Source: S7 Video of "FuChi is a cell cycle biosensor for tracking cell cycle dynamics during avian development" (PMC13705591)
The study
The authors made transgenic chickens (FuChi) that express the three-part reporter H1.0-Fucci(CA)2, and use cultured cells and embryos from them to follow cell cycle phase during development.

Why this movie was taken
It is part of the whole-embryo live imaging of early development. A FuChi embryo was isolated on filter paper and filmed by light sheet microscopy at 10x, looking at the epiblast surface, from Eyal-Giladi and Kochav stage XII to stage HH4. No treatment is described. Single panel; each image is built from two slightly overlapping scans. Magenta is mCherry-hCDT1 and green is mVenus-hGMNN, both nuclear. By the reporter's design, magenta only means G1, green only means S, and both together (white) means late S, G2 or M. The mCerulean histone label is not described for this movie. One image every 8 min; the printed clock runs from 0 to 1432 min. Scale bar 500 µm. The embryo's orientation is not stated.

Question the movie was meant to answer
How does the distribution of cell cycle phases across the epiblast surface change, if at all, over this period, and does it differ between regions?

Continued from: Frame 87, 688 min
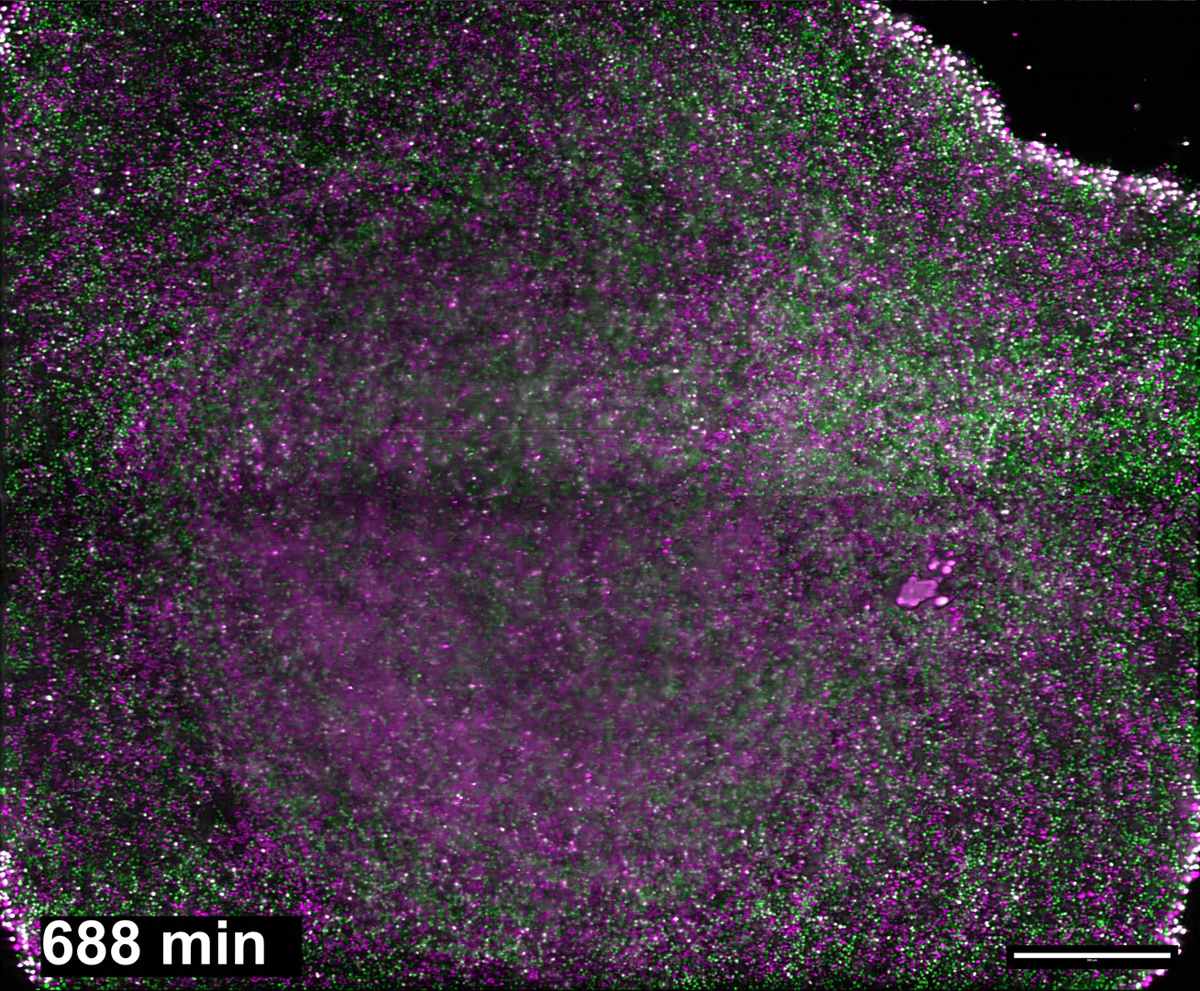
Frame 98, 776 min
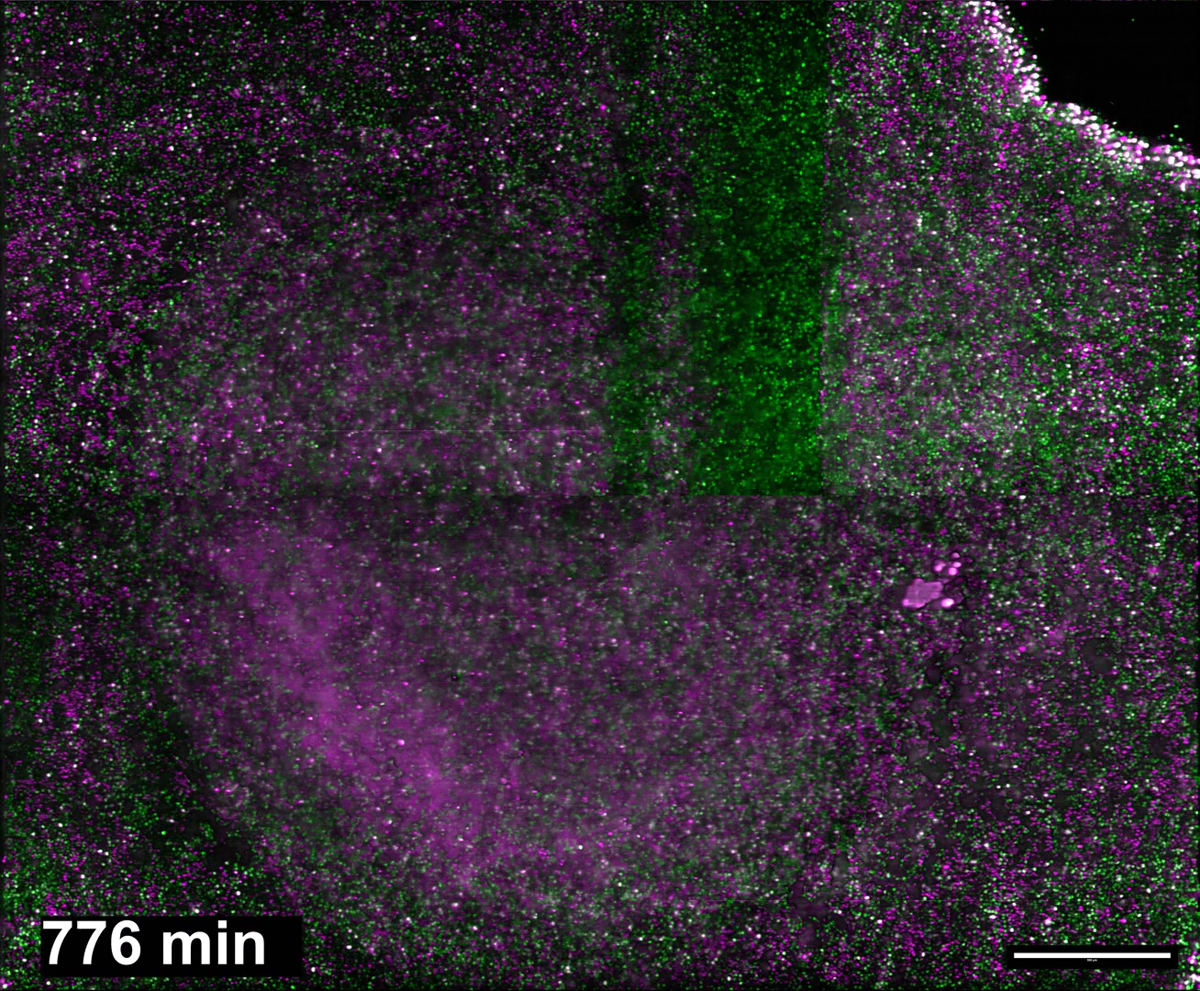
The posterior flank joins the second G1 rise only weakly. Its hCDT1-only nuclei edge up from about 30% to 35% and it stays as rich in hGMNN-only nuclei as before, while the outermost epiblast reaches about 40% hCDT1-only. Some of its cells have probably divided and entered G1 late, but the data do not decide between a simple phase offset and a region that keeps a shorter G1. The abrupt hGMNN-only strips are lost hCDT1 signal, because they have straight sides and stop at the scan join. The hCDT1 channel also drops by roughly 10–15% across most of the field at 776 min, so brightness alone cannot be compared across this point.

The flow persists: the midline stream runs at about 1.5 µm/min away from the crowded flank and both vortices still turn, so convergence toward the future streak continues.

The round zone's border is clearer, supporting the area pellucida reading. Inside it, diffuse hCDT1 signal gathers gradually into a crescent opposite the crowded flank, where the midline stream is heading. Since that flank is probably posterior, the crescent could be G1 hypoblast cells displaced anteriorly, though thickness or focus may contribute.

Epiboly continues: the free margin moves outward by roughly 170 µm and tissue fills the lower corners. No streak is recognisable.

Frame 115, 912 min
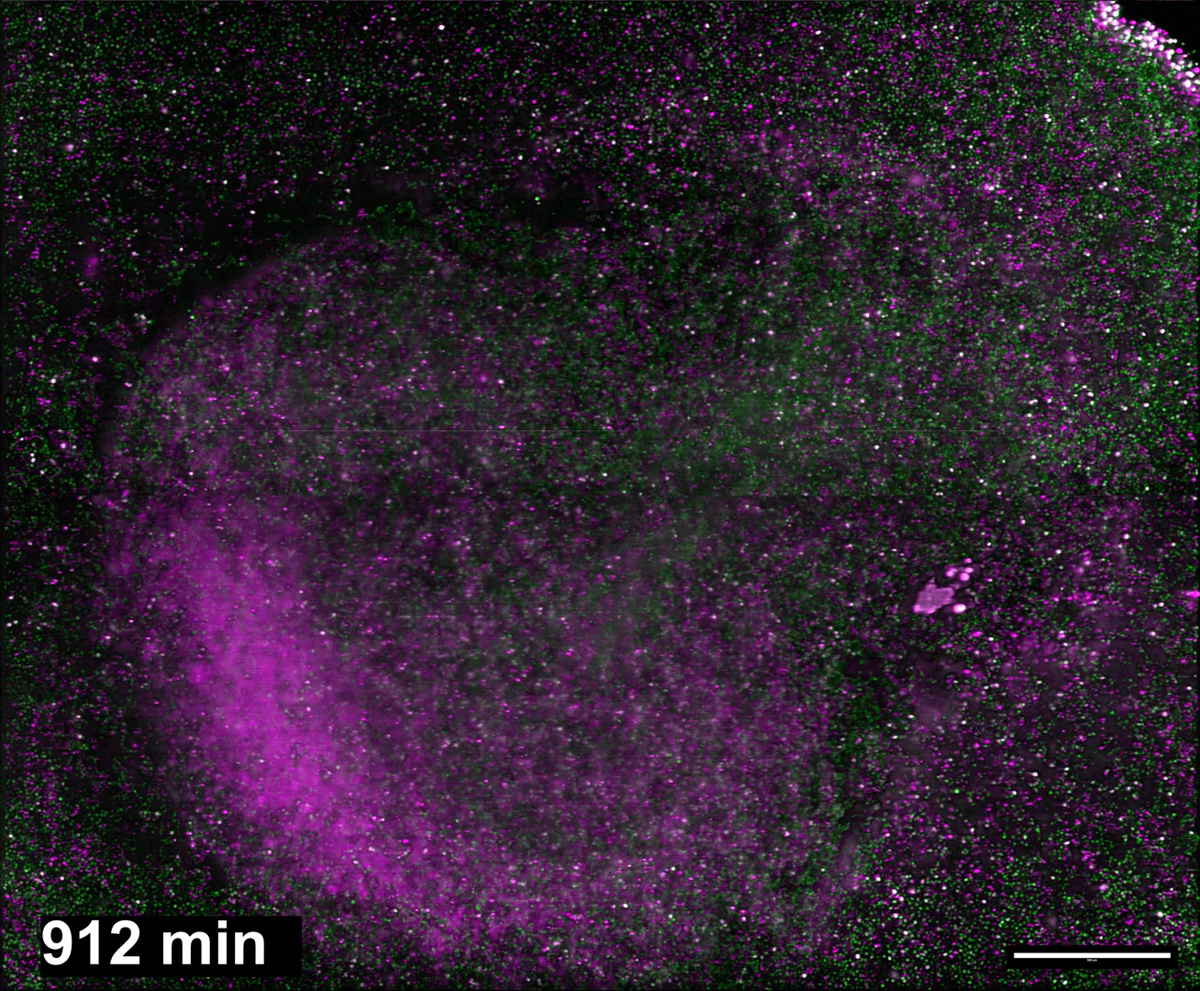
A likely primitive streak is now emerging on the line of the midline stream, which confirms the crowded flank as posterior. From about 800 min, a diffuse hGMNN-rich band narrows and extends from that flank toward the centre of the area pellucida, pointing at the hCDT1 crescent. Cells keep closing in on its base, mainly from one side at about 1 µm/min, while the stream along it still runs forward at 1.3–1.5 µm/min. Converging epiblast cells that keep cycling could produce the band, but ingression is not resolved and its blurred nuclei prevent a clean phase reading.

The crescent steadily brightens and its brightest part shifts outward by roughly 180 µm, approaching the area pellucida border, which also expands. It travels at about the pace of the midline stream. Sharp epiblast nuclei of mixed phase remain visible over its haze, so much of the signal probably comes from a deeper layer: hypoblast cells pushed anteriorly, crowding together and staying in G1 or quiescence. Local tissue thickening could add to it.

The outer epiblast stays near 40% hCDT1-only, so its second G1 rise has become a plateau, while double-positive nuclei thin to below 20%. The posterior flank holds fewer hCDT1-only nuclei, about 34%, and more hGMNN-only nuclei. Epiboly continues, the free margin advancing 300 µm or more while nuclei beyond the anterior border become sparser.

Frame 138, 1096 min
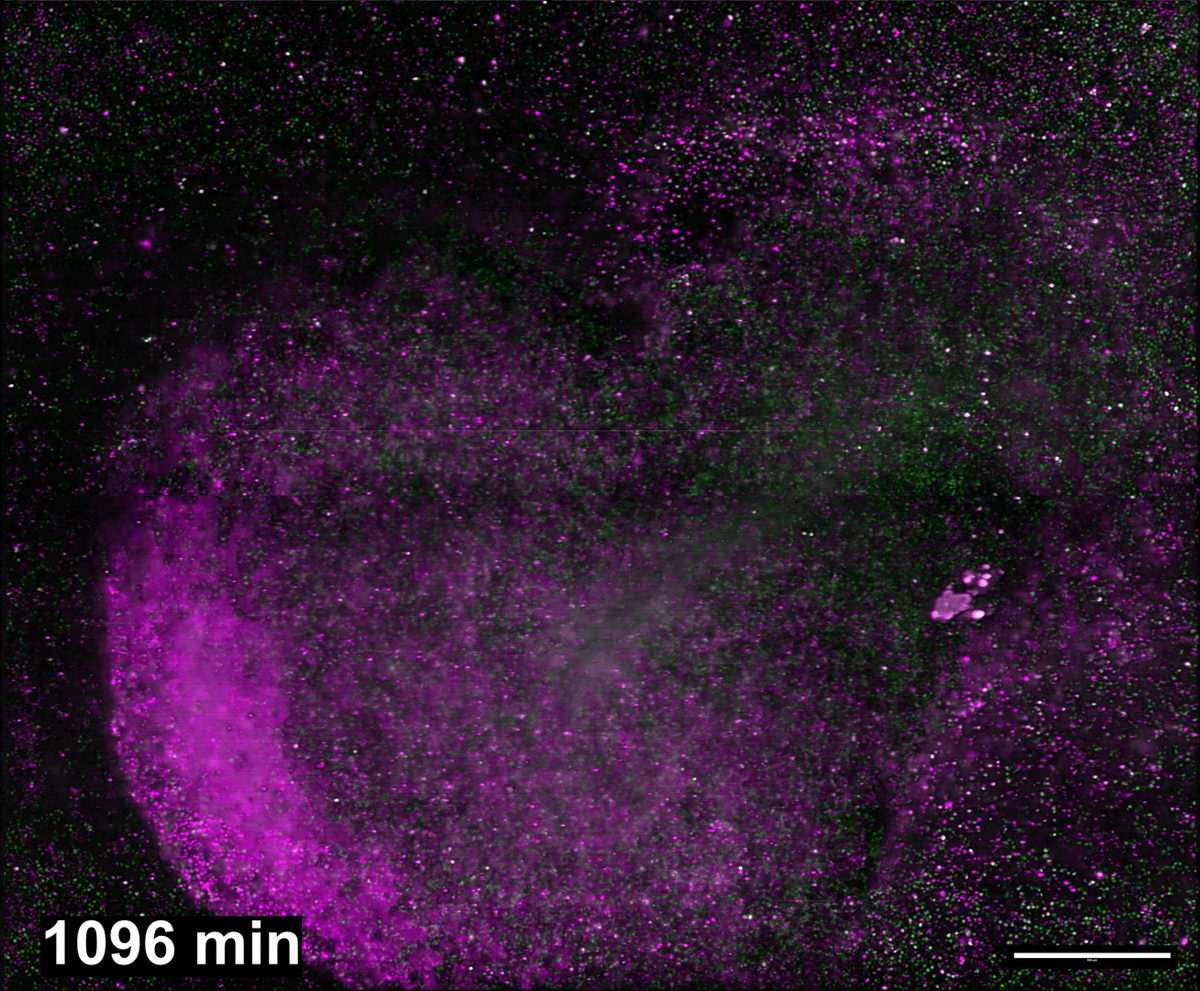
The likely primitive streak has lengthened and the tissue around it has reversed its flow. The tip of the hGMNN-rich band advances roughly 150 µm, to the centre of the area pellucida, mostly before about 1050 min. Over the same time the forward midline stream falls to nothing and then turns slightly backward, while cells on both sides sweep posteriorly at 1–1.9 µm/min. In other chick embryos, late streak flow is also directed backward (PMC7511600), so elongation is probably giving way to backward extension and ingression. Convergence at the base comes almost entirely from one side, so the notch there is not a symmetric pear-shaped narrowing.

Phase use now separates regions. Around the streak base hCDT1-only nuclei fall to about 25% and hGMNN-only nuclei exceed half, whereas lateral epiblast on the other side of the base goes the opposite way, to about half hCDT1-only. Streak-base cells probably keep cycling with a short G1, although haze hides ingression.

The crescent moves another 150–250 µm outward and presses against the anterior border. Discrete hCDT1-only nuclei become resolvable along its rim, so it truly contains G1 or quiescent cells. Displaced hypoblast is known to collect there as the germinal crescent (PMC7058932). However, the hypoblast-side movie of an embryo from HH3 shows no comparable hCDT1-only crescent at first, so this identity stays tentative. The free margin has passed out of view.

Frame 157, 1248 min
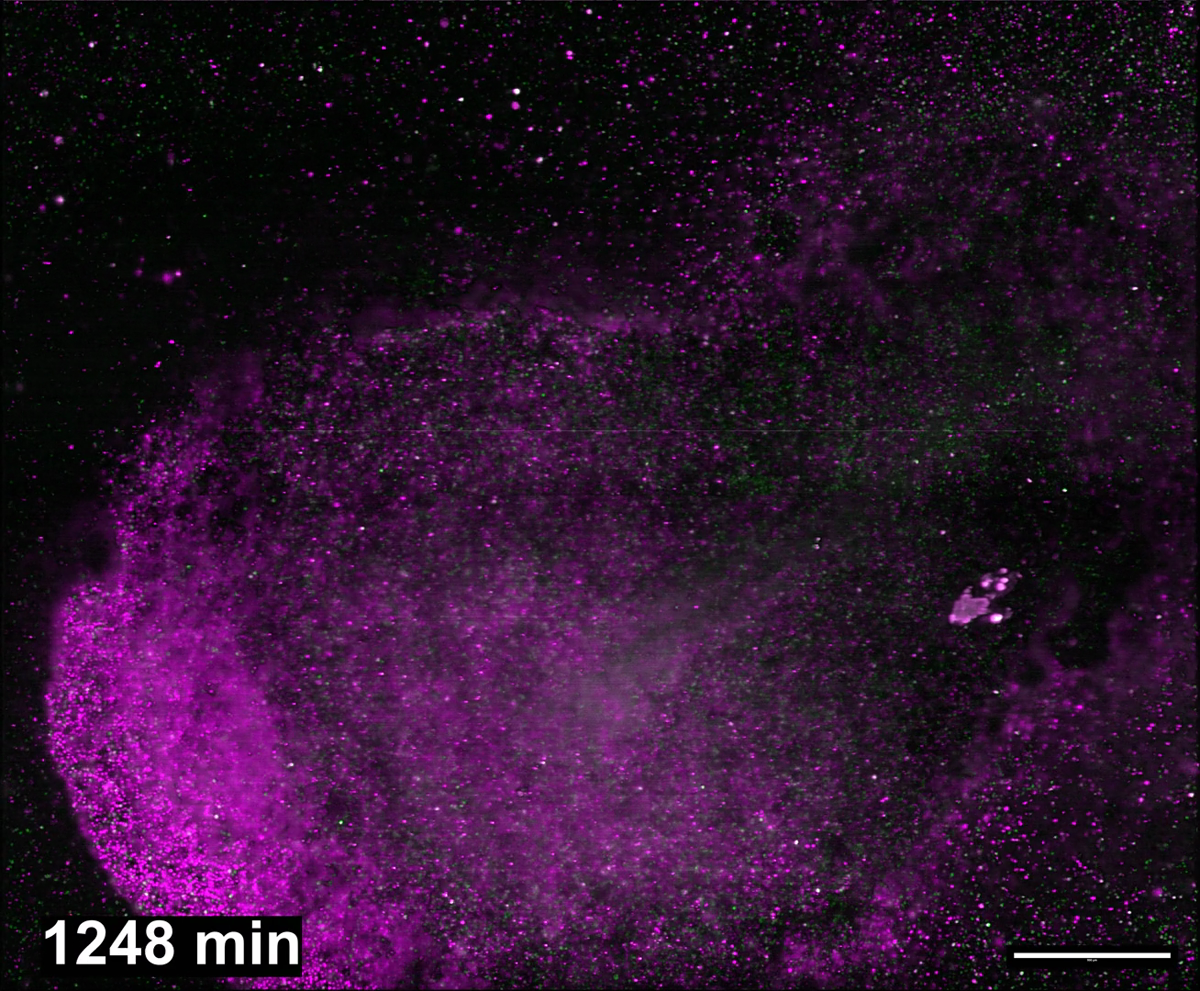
The hCDT1-rich cells at the anterior end keep spreading forward, forming a broader crescent that pushes the area pellucida border out by about 200 µm while its inner edge follows by only about 100 µm. Densely packed hCDT1-only nuclei, first resolved along the rim, now fill much of the outer half; across the crescent they make up about 70% of detected nuclei, some of the rest being epiblast above. This strengthens the reading of a deeper layer held in G1 or quiescence, perhaps displaced hypoblast, now flattening toward the imaged surface as it spreads; the surface view cannot exclude other cell types.

The streak's tip has not clearly advanced, and cells beside it keep sweeping posteriorly until about 1230 min, when the central tissue starts to move forward again. The hazy tip still carries both reporters, so cycling probably continues there. The hGMNN-rich base steadily fades and hCDT1-only nuclei rise there from about 25% to at least 35%, so more of its cells may be in G1, but the general hGMNN dimming could also reflect focus, depth or bleaching.

The notch along one flank smooths out and the large gap beside it shrinks, though smaller gaps appear nearby by 1248 min. Another gap opens near the posterior border from about 1180 min, so deeper tissue or its contact with the epiblast is separating there.

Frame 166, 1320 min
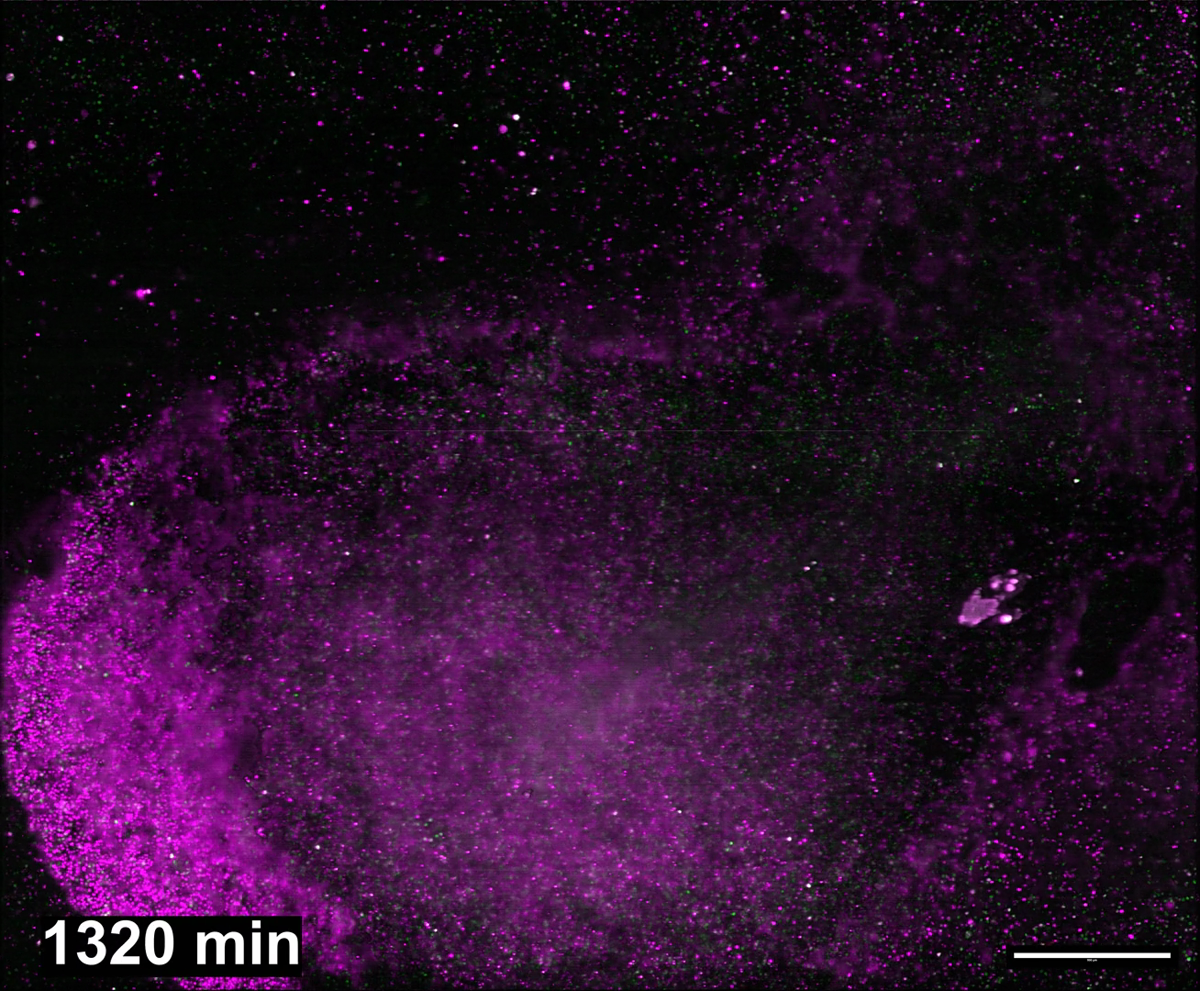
The hCDT1-rich crescent is now moving forward as a whole rather than only spreading. Its outer edge advances steadily by about 130 µm, nearly leaving the field, while its inner edge follows by roughly 100 µm and becomes ragged, opening a darker, cell-poorer strip behind it. The streak tip and the epiblast around it also move forward, by about 100 µm, while tissue behind the streak base moves slowly backward at about 0.4 µm/min. The area pellucida is therefore lengthening along its axis, and the deeper layer is probably carried or pulled with the stretching epiblast. A bright cluster just beyond the border shifts the same way.

Resolved hCDT1-only nuclei now fill more of the crescent and extend along the border past its notch. Few carry hGMNN, so cells probably move without re-entering S.

The tip's advance matches the speed of the surrounding tissue, about 1 to 1.5 µm/min, so it is being carried and need not be extending by itself. hGMNN continues to fade broadly, so phase at the streak base remains uncertain. Dark, sharp-edged gaps near the posterior border widen, and the small ones along the flank join or enlarge; they may be openings in deeper tissue or folds out of focus.

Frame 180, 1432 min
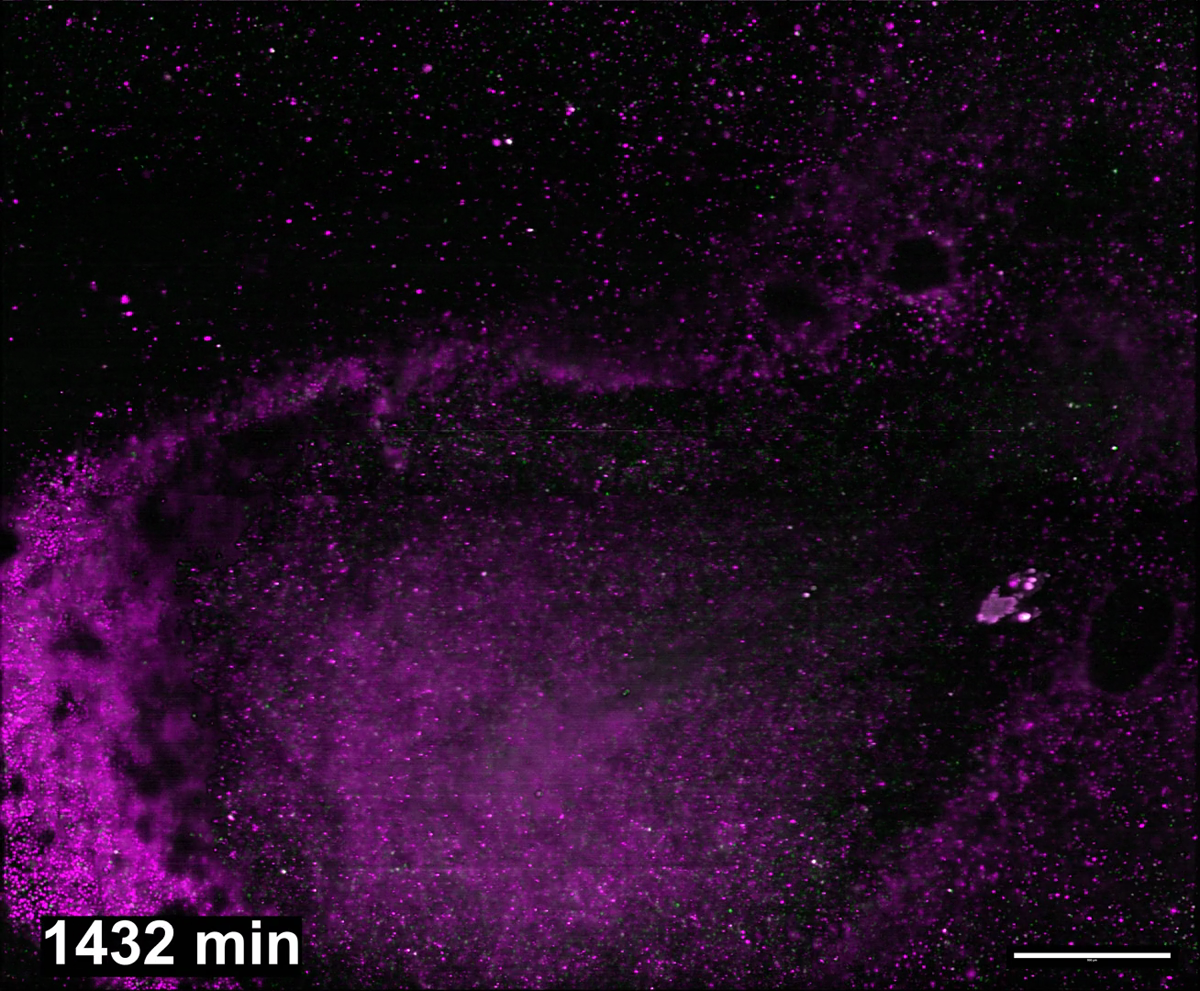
The hCDT1-rich crescent continues anteriorly but now starts to lose continuity. Its inner edge withdraws by a further 150–250 µm and its outer edge leaves the field. Rounded gaps appear first along the inner edge, from about 1376 min, then within the crescent by 1432 min. Small epiblast nuclei persist across the strip it vacated, supporting a separate, deeper layer, probably hypoblast pulled thin or splitting into a network. Detachment or folding out of focus could look similar. Its resolved nuclei remain mostly hCDT1-only, about 84% of those detected, so the cells probably move without resuming the cycle.

Central tissue and the streak's haze keep moving forward, by roughly 120–160 µm, while tissue just behind the streak base moves posteriorly by about 50 µm. The area pellucida is thus still stretching along its axis. Posterior gaps round up with smooth rims, favouring openings under tension or fluid pockets over loose folds.

The streak has faded into central haze, so neither its tip nor HH4 node can be confirmed. Widespread hGMNN loss prevents reading the late hCDT1 dominance as a tissue-wide G1 arrest; the crescent is the clearest lasting regional difference.

